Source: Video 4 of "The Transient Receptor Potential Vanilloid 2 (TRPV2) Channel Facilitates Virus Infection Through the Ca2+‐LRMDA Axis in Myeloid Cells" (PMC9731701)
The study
The authors delete the calcium-permeable channel TRPV2 in mouse myeloid cells, put back normal or mutant channels, and test how viruses attach to and enter the cells.

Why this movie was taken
It belongs to a set of live films of virus on bone marrow-derived dendritic cells (BMDCs). By the order in the text, this should be a BMDC from Lyz2-Cre; Trpv2fl/fl mice (TRPV2 knocked out) given back TRPV2 E572Q, a mutant with one negatively charged residue in the pore region changed to glutamine. The file does not state the condition, so this is not certain. Green is CellMask Green, a plasma membrane stain; red should be SV40 virus particles carrying near-infrared quantum dots. In the paper's matching figure, arrows mark virus particles. Single panel, live high-sensitivity structured illumination microscopy at 37 °C. The printed clock runs from 0 to 30 min over 31 frames, about 1 min apart. No scale bar is visible.

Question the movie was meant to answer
Where are the virus particles relative to the cell membrane, and does their position change over 30 min?

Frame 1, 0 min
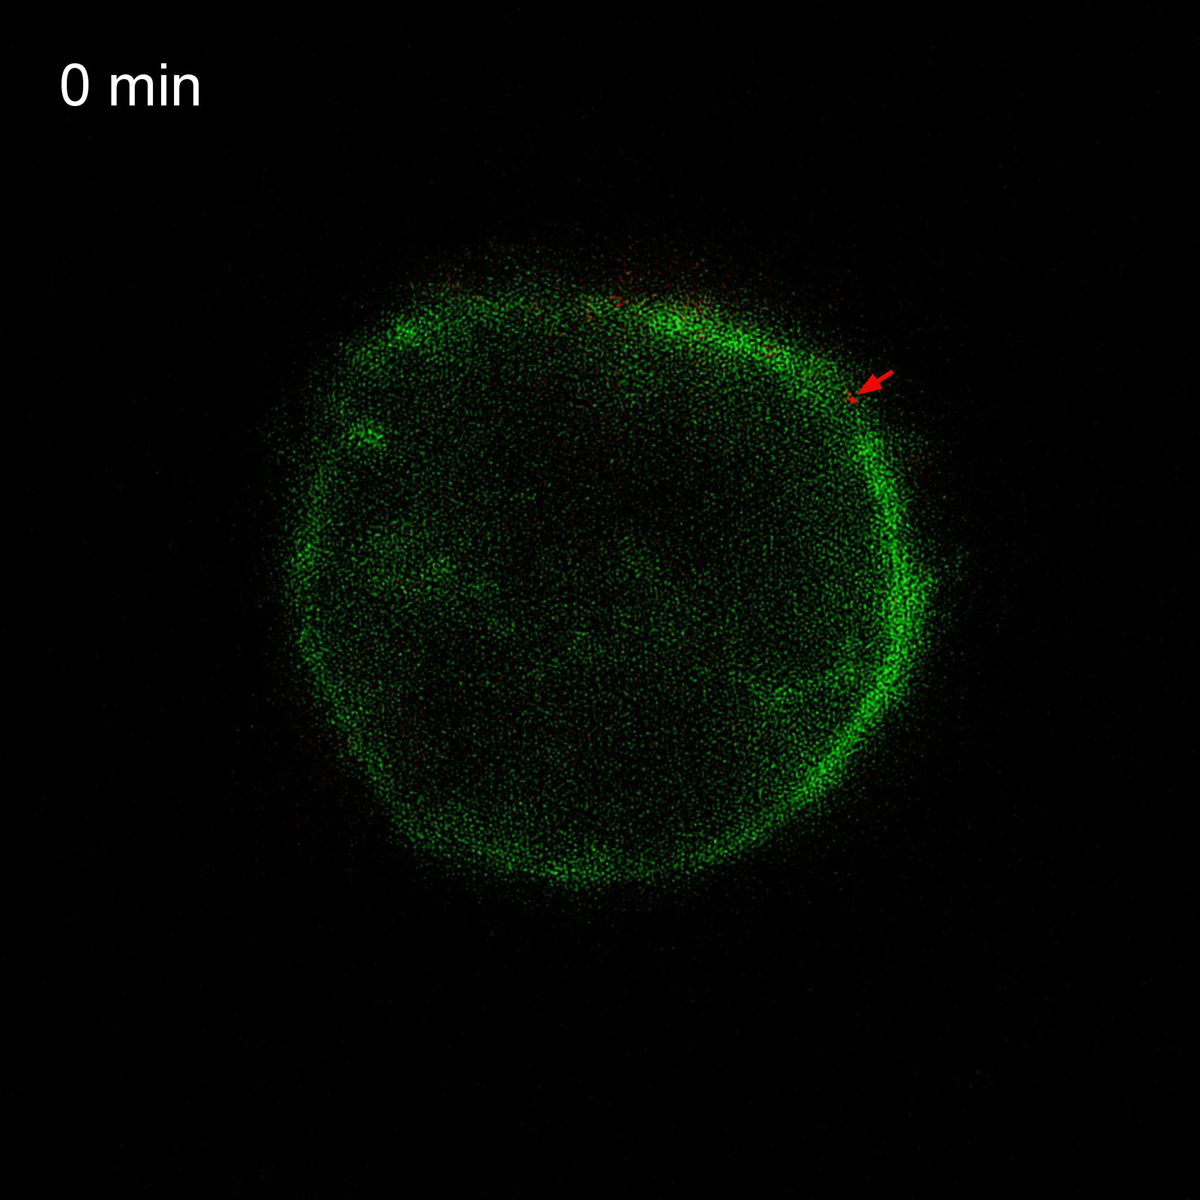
A single dendritic cell is meeting SV40 at its surface, and at clock zero the clearest virus signal, marked by the arrow, sits at the cell edge, with none clearly deeper inside. SV40 has no envelope, so it cannot fuse with the membrane. In other cells, its VP1 capsid protein binds the ganglioside GM1, clustered GM1 helps bend the membrane inward, and vesicles then carry the virus through endosomes to the ER. Attachment can take minutes or less, while uptake often takes tens of minutes or longer.

TRPV2 admits calcium, which could influence the membrane and cortical actin that particles must engage. If this is the E572Q rescue, as the order suggests, the film asks whether a channel with an altered pore residue still supports attachment and entry.

The cell is rounded, with an almost continuous CellMask rim, so its boundary is readable. Faint interior patches may be membrane folds, out-of-focus surface or stain already internalised. The marked particle lies within a weakly stained stretch of rim. Several fainter puncta lie along the neighbouring edge within a diffuse haze, while the opposite edge has none, so this side has probably met virus before the clock starts. The marked particle is probably bound, but one optical section cannot separate attachment from a shallow pit; persistence at the rim or inward movement will be informative.

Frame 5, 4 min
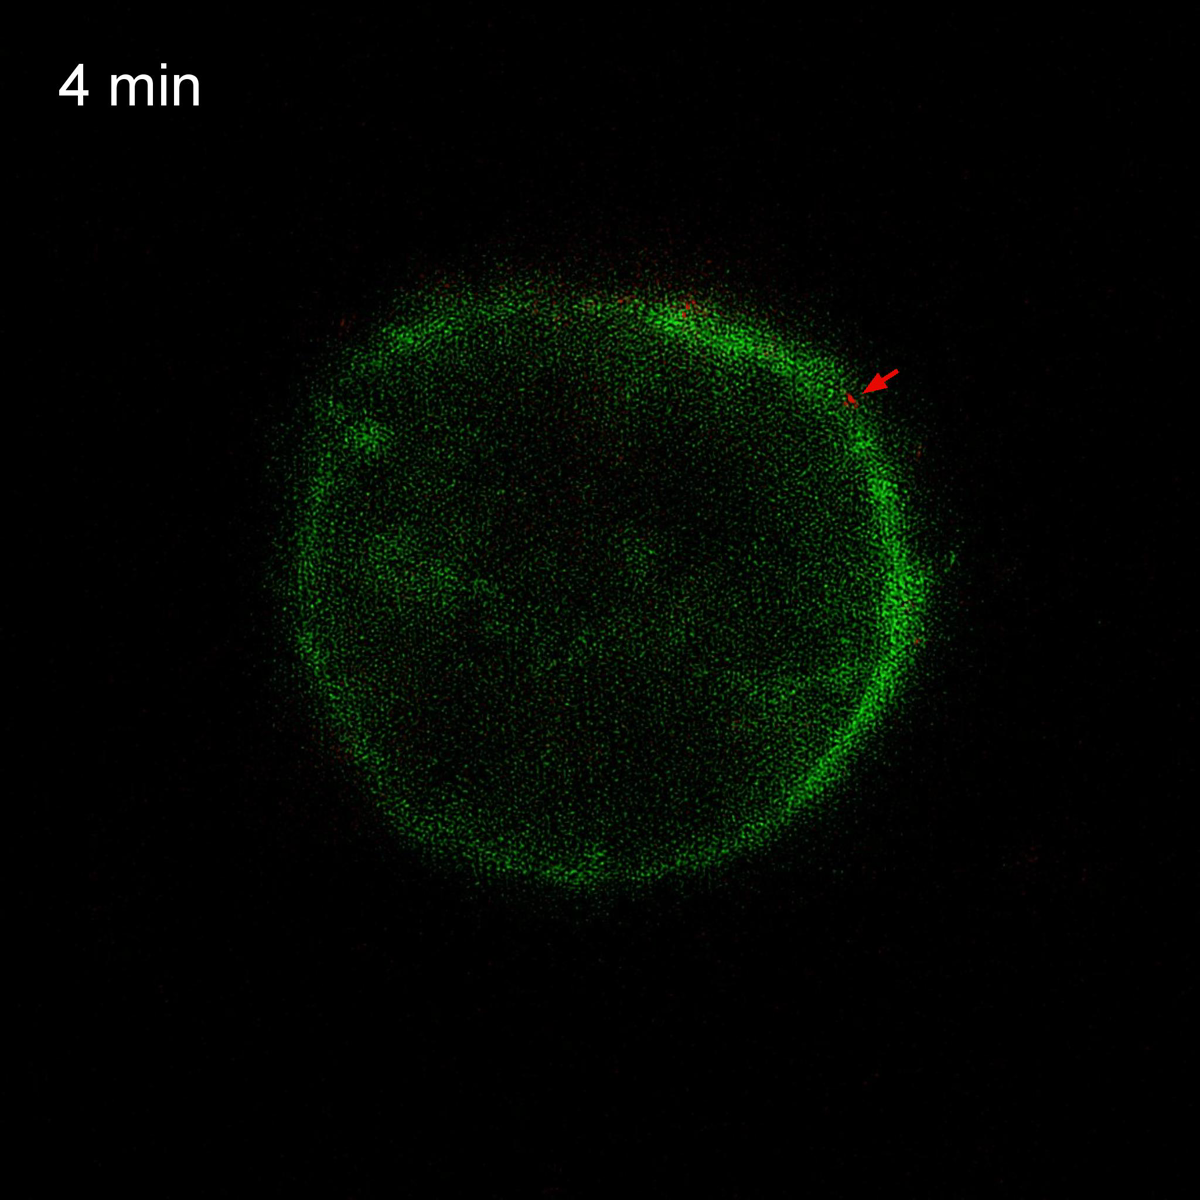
The marked SV40 particle stays tethered to the dendritic cell at almost the same site on the rim for 4 min, with no sign of entry. SV40-like particles diffuse at about 8 µm²/s in solution (PMC3828148), so a free one would usually leave the optical section in well under a second, and reappearance at each minute strengthens the case for binding. It also does not glide along the membrane. Polyomaviruses bound to gangliosides can diffuse, drift or become confined on other cells, partly through cortical actin (PMC2777510), and this particle is probably already confined. Multivalent VP1 binding could hold it there, although a shallow pit would look the same.

The CellMask rim keeps its outline and shows no clear cup or vesicle around the particle. Along the neighbouring edge, puncta within the haze return at the same few sites from minute to minute, so that surface probably holds several bound particles too. A very faint virus-channel spot well inside the rim also returns to one place from 1 min; it could be virus that entered before filming, out-of-focus surface virus or autofluorescence. If this is the E572Q cell, stable attachment is evident, but four minutes is too short to judge uptake.

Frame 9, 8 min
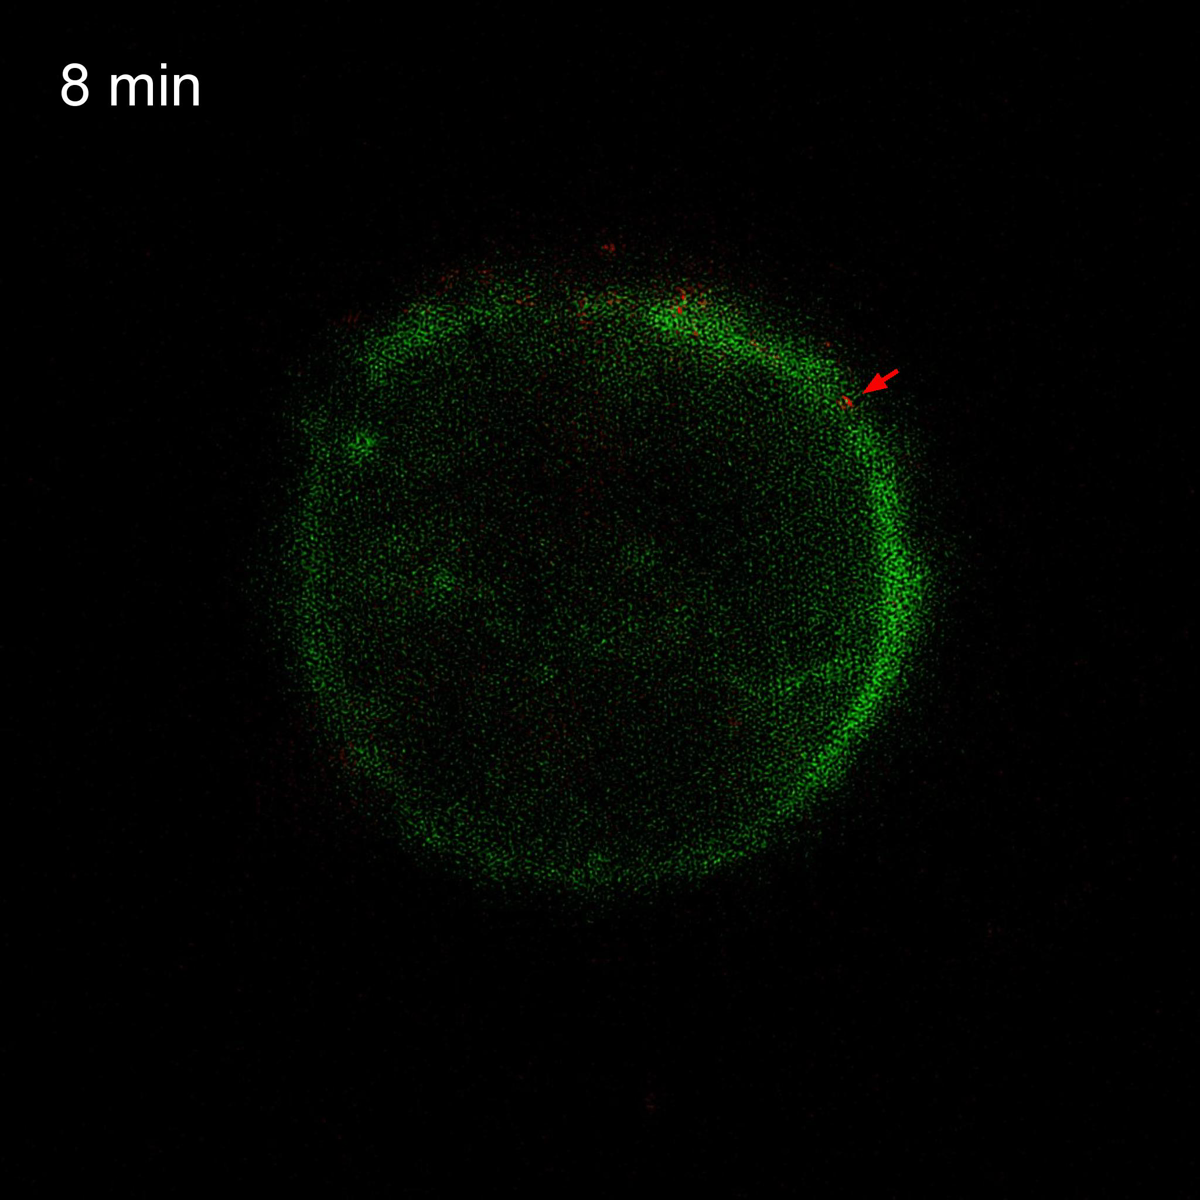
The dendritic cell still holds the marked SV40 particle at its rim at 8 min, so binding continues without clear entry. The particle now sits marginally deeper, by about a hundredth of the cell's width, but it moves back and forth by nearly as much between minutes. That fits local jitter, or membrane and focus movement, better than steady transport. A newly sealed vesicle could also linger this close to the membrane, so uptake is not excluded.

The neighbouring surface keeps its earlier bound sites. A few more puncta stand out there, but total virus signal on that side has hardly risen, so clearer focus explains this at least as well as new arrivals. One spot appears just outside the stained rim at 5 min and stays there through 8 min. Free virus would not linger, so it is perhaps held on a thin, weakly stained protrusion or an out-of-focus fold. The faint interior spot keeps its place and brightens at 8 min, with no particle seen travelling to it.

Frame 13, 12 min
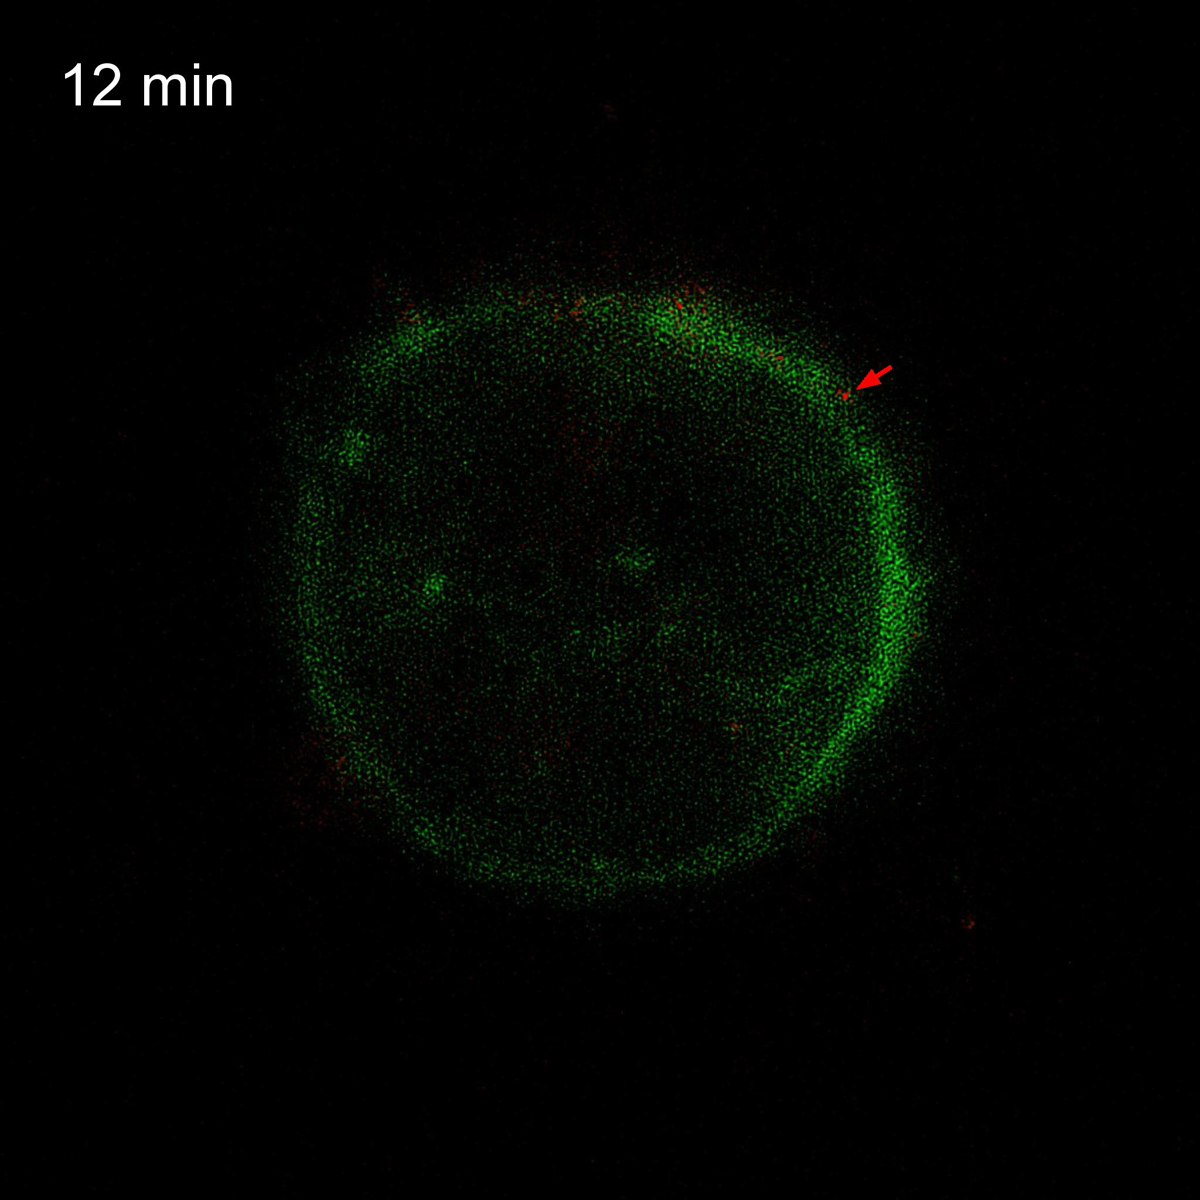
The dendritic cell still holds the marked SV40 particle at its rim through 12 min, again without detectable entry. The particle has shifted by about a hundredth of the cell's width, mainly along the rim and only slightly outward, which supports jitter over transport. Spots well away from the cell appear only briefly, probably as virus drifts through the section, so the marked particle's persistence points to binding.

Virus contact changes elsewhere on the surface. The spot just beyond the virus-bearing rim remains at 9 min, becomes indistinct at 10 and is gone by 11. It may have detached, or its supporting fold may have moved out of focus. On the shoulder farthest from the marked particle, a small cluster becomes clear at 11 min and is still there at 12, which could be new binding or bound virus coming into focus. Puncta between these places keep their sites.

The interior spot becomes about twice as distinct at 9 min without moving and stays so to 12 min. It could be virus in a stationary endosome, virus on membrane above or below the section, or autofluorescence. Compact CellMask patches inside could be endocytosed membrane, but none encloses this spot clearly.

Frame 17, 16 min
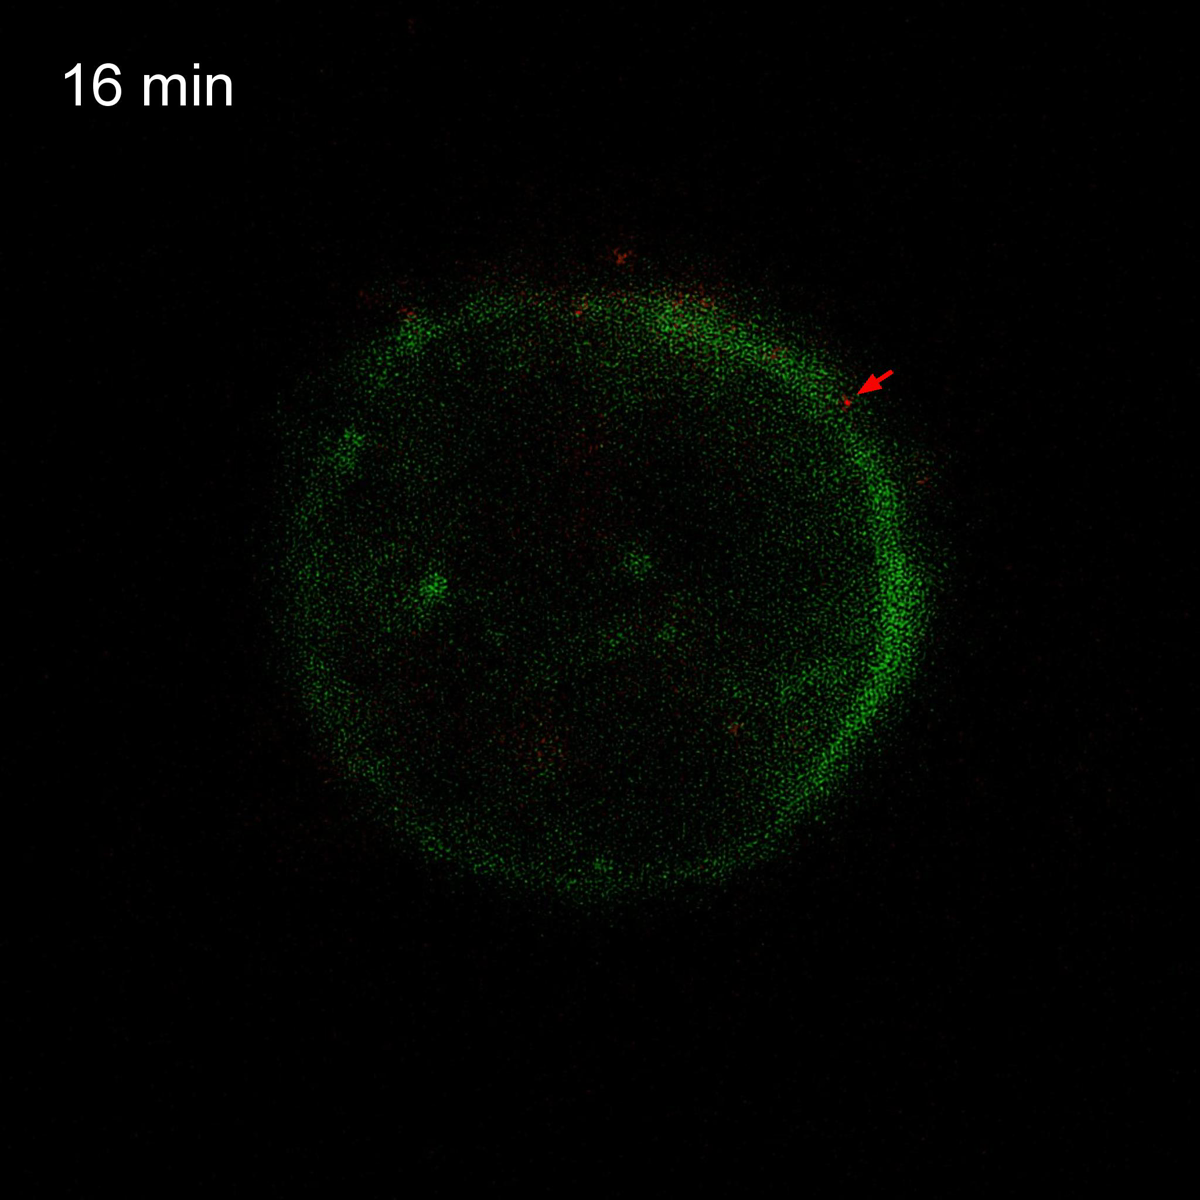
The dendritic cell keeps the marked SV40 particle on its membrane through 16 min, with still no sign of entry. The particle shifts by about a hundredth of the cell's width, mostly back along the rim, which fits small motion of a tethered particle or its membrane better than inward transport. Virus passing outside the cell at 13 and 14 min looks smeared and is gone a minute later, as expected for particles moving during acquisition; the marked one stays compact.

A spot just outside the virus-bearing rim sharpens between 14 and 16 min, within about 2% of the cell's width of the one that faded at 10 min. That favours a lasting holding site, perhaps weakly stained membrane that leaves and re-enters the section, over a second chance arrival. Another spot beside the rim beyond the marked particle appears at 15 min and is shifted and fainter at 16, suggesting looser contact. The total virus signal on the surface has not grown.

The interior spot still keeps its place, which favours a fixed structure but does not identify it as internalised virus. A diffuse patch nearby grows clearer, but could be out-of-focus virus on membrane above or below, or autofluorescence. The CellMask rim has faded to about half, probably by bleaching, so a shallow cup would be harder to see.

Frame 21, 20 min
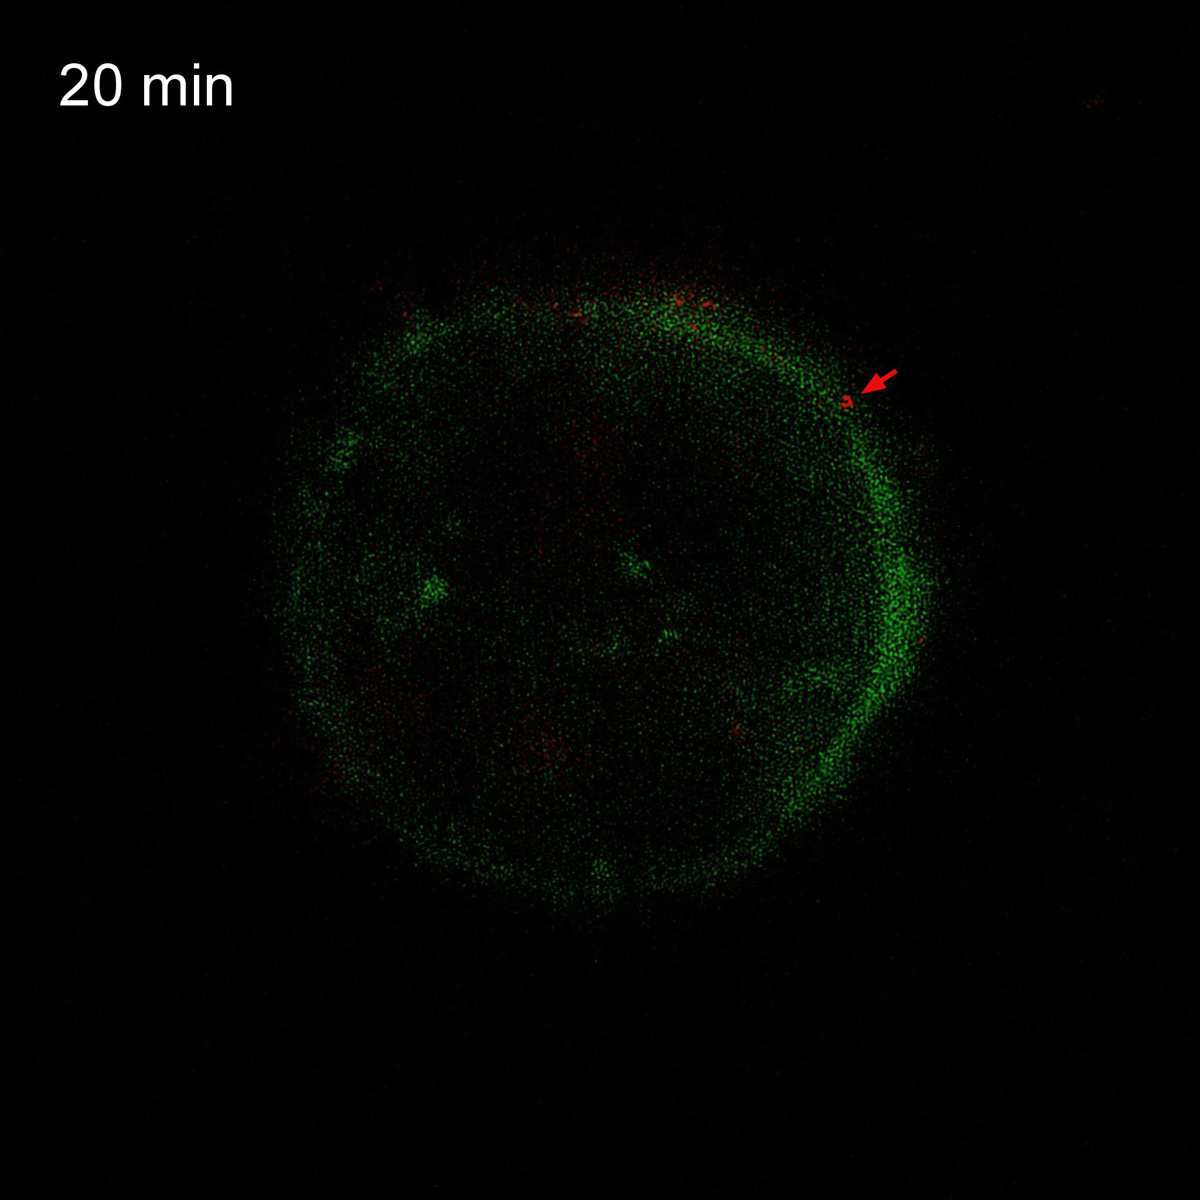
The dendritic cell still holds the marked SV40 particle at its rim at 20 min, so binding persists with no visible entry. Its signal strengthens and broadens between 18 and 20 min, splitting into closely spaced points while its centre stays put. A second virus could have bound beside it, perhaps sharing a ganglioside-rich patch, but quantum-dot blinking or a small focus change could do the same, since puncta on the neighbouring surface also sharpen.

Those puncta remain close to the membrane, so attachment is not limited to the marked site. The thickly stained flank beyond the marked particle also holds a small spot at its outer edge, fixed from 17 to 20 min and seen on and off there since 1 min. The spot just outside the virus-bearing rim, in contrast, is still there at 17 min and gone by 18. Because it had returned to nearly the same place, its loss fits supporting membrane leaving the section, or blinking, as well as weak, reversible contact.

The cell's outline away from the bound virus has begun to creep outward, by about 1% of the cell's width since 12 min. The interior spot stays in place and the nearby diffuse patch persists without resolving into particles. Neither can be traced from the surface, so they do not demonstrate uptake.

